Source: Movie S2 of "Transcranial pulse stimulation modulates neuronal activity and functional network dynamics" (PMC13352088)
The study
The authors apply transcranial pulse stimulation (TPS; ultrashort pressure pulses of about 3 µs) to the heads of mice and study neuronal activity and brain networks.

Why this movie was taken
It is part of the wide-field fluorescence recordings made before, during and after TPS in isoflurane-anaesthetised mice, either expressing the neuronal calcium sensor GCaMP (brighter when calcium rises) or GCaMP-negative controls. Which genotype is shown here is not certain. The brain is viewed from above through a fiberscope, with 488 nm excitation; single panel. The black-red-yellow colours appear to code fluorescence intensity; no scale is printed. A TPS application is three bursts of 100 pulses at 4 Hz (about 25 s each): two at 0.05 and one at 0.25 mJ/mm², with pauses between. Recording was at 20 frames per second, about 40 µm per pixel; the movie's playback timing is not stated and many frames are repeats.

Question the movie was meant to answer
Does the fluorescence signal change over the recording with TPS, and if so when and where?

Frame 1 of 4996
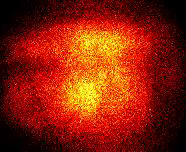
The mouse's dorsal cortex is being filmed from above under isoflurane. If its neurons express GCaMP, calcium entering through voltage-gated channels and synaptic receptors during spiking and synaptic input brightens the sensor within tens to hundreds of milliseconds. At about 40 µm per pixel, each point pools many cell bodies and processes, so the signal reports populations rather than single neurons. Blood also matters, because haemoglobin absorbs both excitation and emission light. In a GCaMP-negative mouse, the glow would be mainly autofluorescence, including mitochondrial flavoproteins. Isoflurane generally strengthens inhibition and weakens excitation, often leaving cortex in slow, synchronised up and down states.

TPS will test whether microsecond pressure pulses alter this activity, perhaps through mechanosensitive channels or membrane deformation, or change blood flow or metabolism instead.

The tissue now gives a broad fluorescence with two brighter territories and a dimmer band entering between two lobes from one edge; these are probably the two hemispheres flanking the midline, although no landmark confirms it. The brighter territories could reflect sensor expression, resting calcium or uneven illumination, so they cannot be called active. The fine speckle is detector noise, not firing cells. This is probably the pre-stimulation state, but one frame cannot show whether the cortex is quiet or between waves.

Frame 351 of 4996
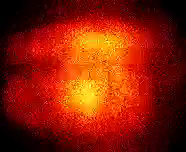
The cortex shows no lasting rise, wave or spreading front over this interval: the same two territories stay brightest and the dim band between the lobes stays put. Its fluorescence settles by about 2%, which early bleaching or a small change in absorbing blood could explain. Patches where the speckle smooths out come from video compression, not from neurons falling silent.

Near frame 127 the bright cortex gains about 7% in one view, and the gain is gone by the next. It is tempting to call this a burst, but dim and bright tissue gain almost the same absolute amount. Calcium acting on a sensor should multiply the local glow, so stray light added over the whole field fits better.

The bright territories persist far longer than a brief GCaMP signal would, so they reflect a standing property such as sensor expression, resting calcium, autofluorescence or uneven light. A steady image does not mean silent neurons, since up states of a few percent could be missed. Nothing yet marks TPS onset or settles the genotype.

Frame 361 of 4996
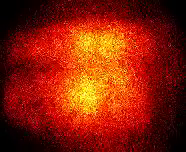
The cortex shows no clear change in activity over these few frames. Both bright territories, the dimmer band between the lobes and the dim periphery keep their places and approximate brightness. The speckle returns across the whole field at once because the video compression refreshed, so it is not a population of neurons starting to fire together. A cortical calcium wave would instead brighten connected tissue and then fade, usually with a moving front or matched activity in both hemispheres.

With the detail restored, one bright territory looks like two patches with a slightly dimmer gap between them. A surface vessel could produce this, since haemoglobin absorbs the light, but so could uneven sensor expression or noise. The smoothing may have hidden the gap earlier, so it should not be read as a new drop in calcium. The provisional baseline stands, with no visible response attributable to TPS.

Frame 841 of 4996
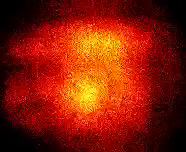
The cortex holds its baseline across this longer stretch, with no lasting rise or travelling wave. Two single-view swings stand out: the tissue dims by about 6% near frame 442 and brightens by about 7% near frame 802, each back to level by the next view. The gain at 802 is close to equal in bright and dim tissue, so it is better explained by stray light than by neurons. The dip is heavily smoothed by compression and also reaches the dim periphery, so it is no clear pause in calcium either.

The broader territory's gap stays in one place when many views are averaged, although speckle and smoothing often hide it in single views. That persistence favours a surface vessel, whose haemoglobin absorbs the light, or a fixed boundary in the tissue.

Between these swings the mean stays level, which argues against a large, slow shift in blood volume or oxidative metabolism and against obvious bleaching. Because TPS onset is unmarked, this could be continued baseline or stimulation without a visible response.

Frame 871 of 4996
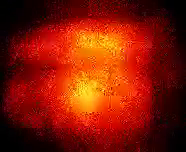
The whole field dims in this interval. The bright territories lose about 4% against their earlier level, while the dim band and the dim flank of the compact territory's lobe lose 7–9%. A fall in neuronal calcium should remove the most signal where the glow is strongest, in proportion to it. Here the fractional loss is largest in the dimmest tissue, so most of the drop probably comes from less background light reaching the fiberscope. One view near frame 847 also carries a dark horizontal strip running straight across brain and dim surroundings alike, a camera or lighting effect that no cortical territory would follow.

A small real contribution, such as more absorbing blood or reduced synaptic drive, cannot be excluded beneath this. No brightening spreads from one area to the next or appears in both lobes together.

Brief responses also remain possible: during a TPS burst, pulses would arrive every 250 ms, and GCaMP decay could blend small pulse-evoked signals into a slight plateau. The dimming is not that plateau, and it fits either genotype.

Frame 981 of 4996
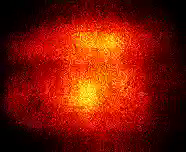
The field stays slightly dim and is then lit by one brief flash, after which it returns to that dimmer level. Near frame 928 the bright cortex gains about 23% in one view, and the gain is absent in the views nine frames before and after. No front is resolved.

A widespread anaesthetic burst could look this sudden: in isoflurane-anaesthetised rats, calcium bursts start at a focus and cross the cortex within about 100 ms (PMC7835516). The size pattern argues against it. A burst multiplies the fluorescence already present, so sensor-rich tissue gains most. Here the dim band, the dark periphery and the brightest core all gain almost the same absolute amount, so the dimmest tissue more than doubles while the brightest gains only a fifth or so. Light added evenly over the view fits that; neurons taking up calcium do not.

The flash therefore does not favour a GCaMP mouse. Whether the light came from the room, the excitation source or the TPS apparatus is not shown, and it is no evidence of a cortical response.

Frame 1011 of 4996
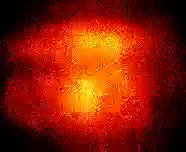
The cortex begins this interval at its dimmest, about 5% low in one view, and recovers most of the loss over the next few. The far edge beyond the compact territory remains darkest, so the recovery is uneven across the field. Midway, the broader territory's side is a few percent above its usual level while the compact territory's side is a few percent below, but the difference is brief and close to the flicker. Compression smoothing makes the tissue joining the two look more uniformly bright than it is.

If these neurons express GCaMP, a return of synaptic drive after a pause could lift both lobes like this. The dip also dimmed the periphery, however, so changing light explains it at least as well.

There is no second flash, no front crossing between the lobes and no regular repeat that would suggest a TPS pulse train. The genotype remains unsettled.

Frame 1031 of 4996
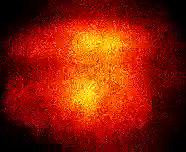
The cortex shows no calcium event in this short interval. The broader territory's side creeps up by about 3%, while the compact territory stays 2–3% below its early level, so the two lobes drift slightly apart. Opposite changes in the two hemispheres are not what a bilateral anaesthetic burst would give, and they are small enough to come from a change in how light reaches or leaves each side. The last sampled views are almost identical and may repeat one recorded image, so they add little evidence that the neurons stayed quiet.

The broader territory again looks like two patches with a slightly dimmer gap, and the split holds through these views. A surface vessel absorbing light, or a fixed boundary in the tissue, remains the best explanation.

No front spreads, and neither a spontaneous rhythm nor a TPS response is established.

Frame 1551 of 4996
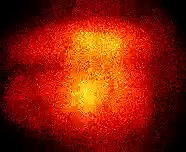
The two lobes change in opposite directions for a while, then return close to their standing pattern. From about frame 1036 to 1144 the broader territory gains about 7% and the front part of its lobe about 11%, while the compact territory falls by about 2%. Activity in one hemisphere could do something like this, but the change runs as a smooth gradient across the whole view, from about +16% at one margin to −15% at the opposite one, well beyond the bright tissue. The layout itself does not shift, and the gradient collapses within about nine frames. Tilted illumination or light collection, perhaps a moved fiberscope or head, explains this better than neurons. A slight tilt remains afterwards.

Nothing resembles a spreading depolarisation, in which neurons and glia lose their ion gradients: in isoflurane-anaesthetised mice that wave crosses cortex at about 4 mm per minute (PMC7393358). No front moves here.

Short bursts could still fall between the sampled views. TPS timing and genotype remain unknown.

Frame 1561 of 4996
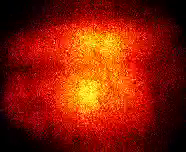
The cortex shows no change in fluorescence that can be told from flicker. The compact territory looks somewhat fuller, but its mean rises by less than 2% and the broader territory's does not rise, both within the usual scatter between single views. Returning speckle sharpens the compact territory and makes the dim band look narrower, so the fullness is probably a matter of video compression.

A small local up state, in which recurrent excitation briefly recruits one patch of neurons, could be this weak. Nothing supports it here: the new look is present early and then holds, possibly because one recorded image is repeated, so neither a rise nor a decay can be read. Large anaesthetic bursts usually engage both hemispheres through callosal and thalamic connections, and no such paired rise appears. Nothing ties this to TPS.

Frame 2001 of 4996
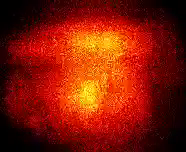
The cortex keeps its standing fluorescence through most of this interval, about level with the stretch before, but two single views depart from it. Near frame 1900 the bright cortex gains about 9%, more on the broader territory's side, and is back to level by the next view. Dim tissue gains almost as much in absolute terms as bright tissue, so this again looks like added light rather than calcium filling neurons.

In the last sampled view the compact territory and its flank beside the dim band look dimmer. The loss forms a straight strip across the field, as strong in the dim surroundings as in the bright core. A pause in synaptic drive would follow cortical territories and take most from the brightest tissue, so a flicker in the light during the camera's readout is more likely. Neither the dip nor the brightening shows suppression or excitation by TPS.

No dark or bright front crosses the tissue, and the mean gives no sign of a local up state in the compact territory.

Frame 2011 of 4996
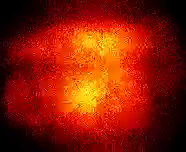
The cortex returns to its standing level, so the dip in the last view did not persist. The compact territory's core and its flank toward the dim band regain their fluorescence, a recovery of about 4%, while the other territory changes by less than 2%. The recovery is already present early in the interval with no front leading it, although compression has smoothed much of the flank.

So quick a return argues against photobleaching, which would not reverse, and against lasting suppression by TPS. A large blood-volume change would probably also take longer to reverse, although the unknown playback timing limits this point.

A short pause in synaptic drive followed by a renewed up state could in principle produce such a dip and return in GCaMP neurons. The strip-like dip crossed brain and dim surroundings alike, however, so I count neither the dip nor the recovery as neuronal.

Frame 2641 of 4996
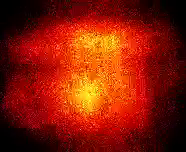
The cortex fades very slowly through this interval, ending about 2% below its level before frame 1900. Both territories, the joining tissue and the dim band take part, with no moving front. So gradual a fall fits slow bleaching of the sensor or of natural flavoproteins, a small rise in absorbing blood, or weakening illumination; it is too slow for a burst and too small for a loss of resting calcium that I could name with confidence.

The compact territory's core narrows partway through and widens again within the flicker. A brief field-wide gain of a few percent near frame 2161 is gone by the next view and is not concentrated in the brightest tissue, so it is not a clear calcium event.

If pulses have already arrived, the tissue shows no sign of membrane injury: torn membranes would probably admit calcium and leave a persistent bright patch in a GCaMP mouse. A GCaMP-negative cortex could look equally steady, and TPS onset is still unmarked, so this shows neither a response nor the absence of one.

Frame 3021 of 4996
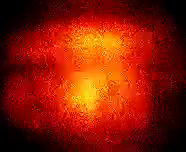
The cortex continues its slow fade by about another 1%, with no moving front and no brief rise in any sampled view. Both territories and the joining tissue share the fade, as bleaching, dimming light or slightly more absorbing blood would give. The joining tissue looks brighter at the end only where compression has smoothed it, and the broader territory is about 3% low in that last view, so these changes do not look like one population of neurons being recruited.

The absence of bursts now carries some weight. Under isoflurane, cortex often alternates between widespread bursts and quiet, and three other recordings from this study show brief rises of roughly 4–10% shared by both hemispheres, strongest where the tissue is brightest. Rises of that size and length would stand out here, and none has appeared.

This cortex may lack GCaMP, may express little of it, or may be too deeply or too lightly anaesthetised to burst. A weak TPS response remains possible.

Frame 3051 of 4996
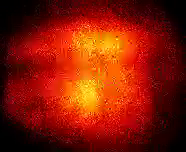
The cortex shows no calcium event here; instead both territories slip by about 3% together toward the end. The dim flank and the outer margin beyond the compact territory dim by a larger fraction, so a small loss of background light is more likely than neurons falling quiet. The joining tissue beside the compact territory, which looked fuller in the last view, dims once its speckle returns, so that fullness owed much to compression smoothing. The broader territory's split shows only weakly, because smoothing blurs it, but a fixed vessel or tissue boundary remains the best reading.

The compact territory's flank shows no gain. This bears on an indirect route: in other mouse work, ultrasound can activate the auditory pathway and excite cortex widely (PMC10690554), which should brighten particular areas, often in both hemispheres. No such pattern stands out, but isoflurane could weaken it below the flicker, auditory cortex may lie outside the view, and TPS may not be on.

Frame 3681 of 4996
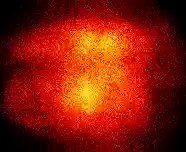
The cortex keeps its standing fluorescence through this longer stretch, with no moving front and no burst; its slow fade has nearly levelled off, about 3% below the early level. Both bright territories and the dim band between the lobes persist. The joining tissue and the compact territory's flank look slightly fuller at the end only because the speckle has just returned.

The split in the broader territory is clear in the last view and weaker in others, but averaged over time it stays in place and joins a dark, branching line that crosses toward the other lobe. That is the form of a surface vessel, so I now read it as one, with fair confidence.

In three other recordings of this length from the study, the cortex begins a lasting rise of 10–20% between about frames 3640 and 3690, which may mark TPS if they share one timetable. This cortex shows no such step by frame 3681. Absent GCaMP, poor expression or no effective stimulation could explain that. Unchanged mean fluorescence would not exclude altered coupling between regions.

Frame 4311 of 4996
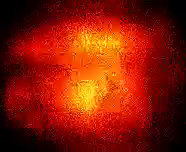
The cortex keeps its standing fluorescence apart from one abrupt flash that cannot be neuronal. Near frame 4078 everything on the compact territory's side of a perfectly straight line brightens at once, dark surroundings as much as tissue, while the other side hardly changes. No vessel, hemisphere or calcium wave has such an edge. A flash of light arriving while the camera was reading out its rows would produce it, and it has gone by the next view. This supports reading the other field-wide flashes as light rather than anaesthetic bursts.

Otherwise the mean changes by less than 1%, with no lasting rise, loss or front. The fuller look of the joining tissue at the end is compression smoothing.

The compact territory ends at a slanted, fairly abrupt border on the side away from the dim band's entry. Averaged over time, the border follows a fixed dark line like a surface vessel, so it is probably anatomical. In the study's other three recordings the cortex stays 10–20% or more above baseline for much of this stretch; here it does not. A brief or weak response remains possible.

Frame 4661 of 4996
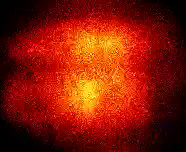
The cortex keeps its standing fluorescence, with no widespread brightening, lasting loss or moving front. Both bright territories look slightly fuller early on and the compact one narrows by the end, but the mean differs by only about 1% across the interval, which gives no evidence of calcium entry or clearance.

With speckle restored, the compact territory grades more gently into the neighbouring tissue, and in one view its edge ran straight along a compression block. The slanted border beneath still holds its place on average, so compression exaggerates a real boundary, probably an absorbing vessel, rather than creating it.

The steady glow also argues against a gross failure of oxygen supply. Oxygen loss would probably dim oxidised flavoproteins in a GCaMP-negative cortex, or eventually load GCaMP neurons with calcium as their ion pumps fail. The tissue thus looks stable late in the recording, but TPS timing remains unmarked and a weak or brief response could still be hidden.

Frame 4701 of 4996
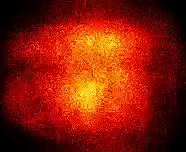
The cortex stays at its standing fluorescence, with no widespread brightening and no front crossing between the lobes. Both territories dip by 1–3% in one view near frame 4672 and recover by the next. The compact territory's core looks slightly broader at the end, but its mean is unchanged and much of its flank had been smoothed by compression, so this is not evidence of calcium entry.

The other territory shows two patches at the start and end, with the gap in about the same place, as a fixed vessel or tissue boundary would give.

The views are close together, so a strong, sustained calcium rise would show. If the neurons express GCaMP, the steady mean also gives no sign of a marked change in anaesthetic depth, since lighter isoflurane usually replaces isolated bursts with more continuous firing. Mean brightness cannot exclude a small change, and no response can be tied to TPS.

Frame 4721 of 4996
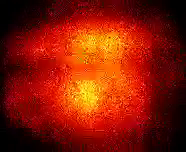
The cortex shows no resolvable calcium event in this short interval. The compact territory is at most 2% fuller and the broader one less than 1%, both within the flicker, and the compact one has already eased by the end. The tissue joining them looks a little dimmer, but compression has flattened it into uniform blocks with straight edges, so neurons there need not have quietened. The last views may repeat one recorded image, so apparent persistence adds little.

If real, a paired lift could be matching areas in the two hemispheres fluctuating together: in isoflurane-anaesthetised rats, calcium activity is highly correlated between such areas (PMC7835516), through callosal and shared subcortical inputs. A change this small and unequal does not show it. Testing whether TPS alters that coupling would need the uncompressed signal over time. The other territory's split is weaker here but stays in about the same place, as a vessel would.

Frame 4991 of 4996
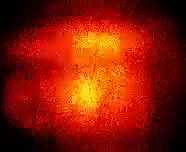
The cortex ends the recording at its standing layout, with no widespread brightening and no moving front. Both bright territories and the dim band between the lobes persist, about 5–6% fainter than at the very start after a slow, shared fade. One view near frame 4969 dims by about 3%, mostly in a band crossing the field, and recovers; it resembles the earlier light flickers rather than quietened neurons. The joining tissue looks full again wherever its speckle returns, so its dimming in my last note was probably compression.

No candidate calcium event is left. The field-wide flashes added almost equal light to dim and bright tissue, and one had a straight edge across the view. If TPS strongly drove these neurons, three pulse trains would probably give episodes of raised fluorescence; none appears. The cortex also lacks the repeated bilateral bursts and lasting late rise seen in three other recordings from this study. A GCaMP-negative control would look like this, though weak expression, or no effective stimulation in a cortex that was not bursting, is not excluded. Responses of about 2% or less could be missed.

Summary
The mouse's dorsal cortex is filmed under isoflurane, which generally favours synchronised bursts separated by quiet. If the neurons express GCaMP, spiking and synaptic input admit calcium and brighten the sensor, and pumps and exchangers then reverse this. Without GCaMP, the glow would be mainly autofluorescence, including flavoproteins. Haemoglobin absorption shapes either signal.

Playback timing is unstated, so times are frame numbers. From frame 1 to 4991 the tissue keeps two bright territories, probably one per hemisphere, and a dim band, probably the midline, entering between two lobes. Averaged over time, fixed dark branching lines like surface vessels cross this pattern. The cortex fades slowly, by 5–6% in all. Single-view brightenings near 127, 802, 928 (the largest), 1900 and 4078 add almost equal light to dim and bright tissue; at 4078 the light stops at a straight edge across the view. These are stray light, not calcium. The field is slightly dim from about 840 to 1000, and from 1036 to 1144 one side brightens while the other dims in a smooth gradient across the view, as tilted illumination or light collection would give. No sampled view shows a travelling front or a lasting calcium load.

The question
The fluorescence changes, but nothing in it looks like a neuronal response, and TPS onset is not marked. Apart from the slow fade, the changes are field-wide light. No set of three episodes matches the three bursts, and no area responds repeatedly. Three other recordings from the study show what responding tissue looks like: repeated rises of 4–10%, shared by both hemispheres and strongest in the brightest tissue, and a sustained rise of 10–20% beginning between about frames 3640 and 3690. If all share one timetable, TPS probably begins near 3600. Here the mean changes by less than 1% across that point, within its usual drift. The recording is therefore probably the GCaMP-negative control, although weak expression or no effective stimulation in a cortex that was not bursting could look similar. Rises of about 5% spanning a sampled view would have been seen; rises of about 2%, or events falling between views nine frames apart, could be missed. The mean signal also cannot reveal altered network coupling.

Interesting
1. The cortex shows none of the bilateral bursts or the late rise seen in the other three recordings. The absence is fairly certain; its cause is not. Sensor mapping in this brain, EEG, and sham and real TPS in both genotypes would separate missing sensor from missing activity or stimulation.

2. The field lights up in brief flashes, and from 1036 to 1144 it tilts. I am confident the flashes are not neuronal, and fairly confident about the tilt. Whether any comes from the TPS apparatus is unknown. A light-source reference and a logged pulse trigger would tell, and matter because such flashes could pass for evoked activity in a GCaMP mouse.

3. The broader territory's split and the compact territory's slanted border stay in place throughout, so they are probably vessels or tissue boundaries; haemoglobin-absorption imaging would test this. The hemispheres' small fluctuations correlate only moderately here (about 0.6, against 0.96 or more before the late rise in the other recordings), and partly with the dark margin too (0.5), so much of this probably reflects shared light rather than callosal coupling.

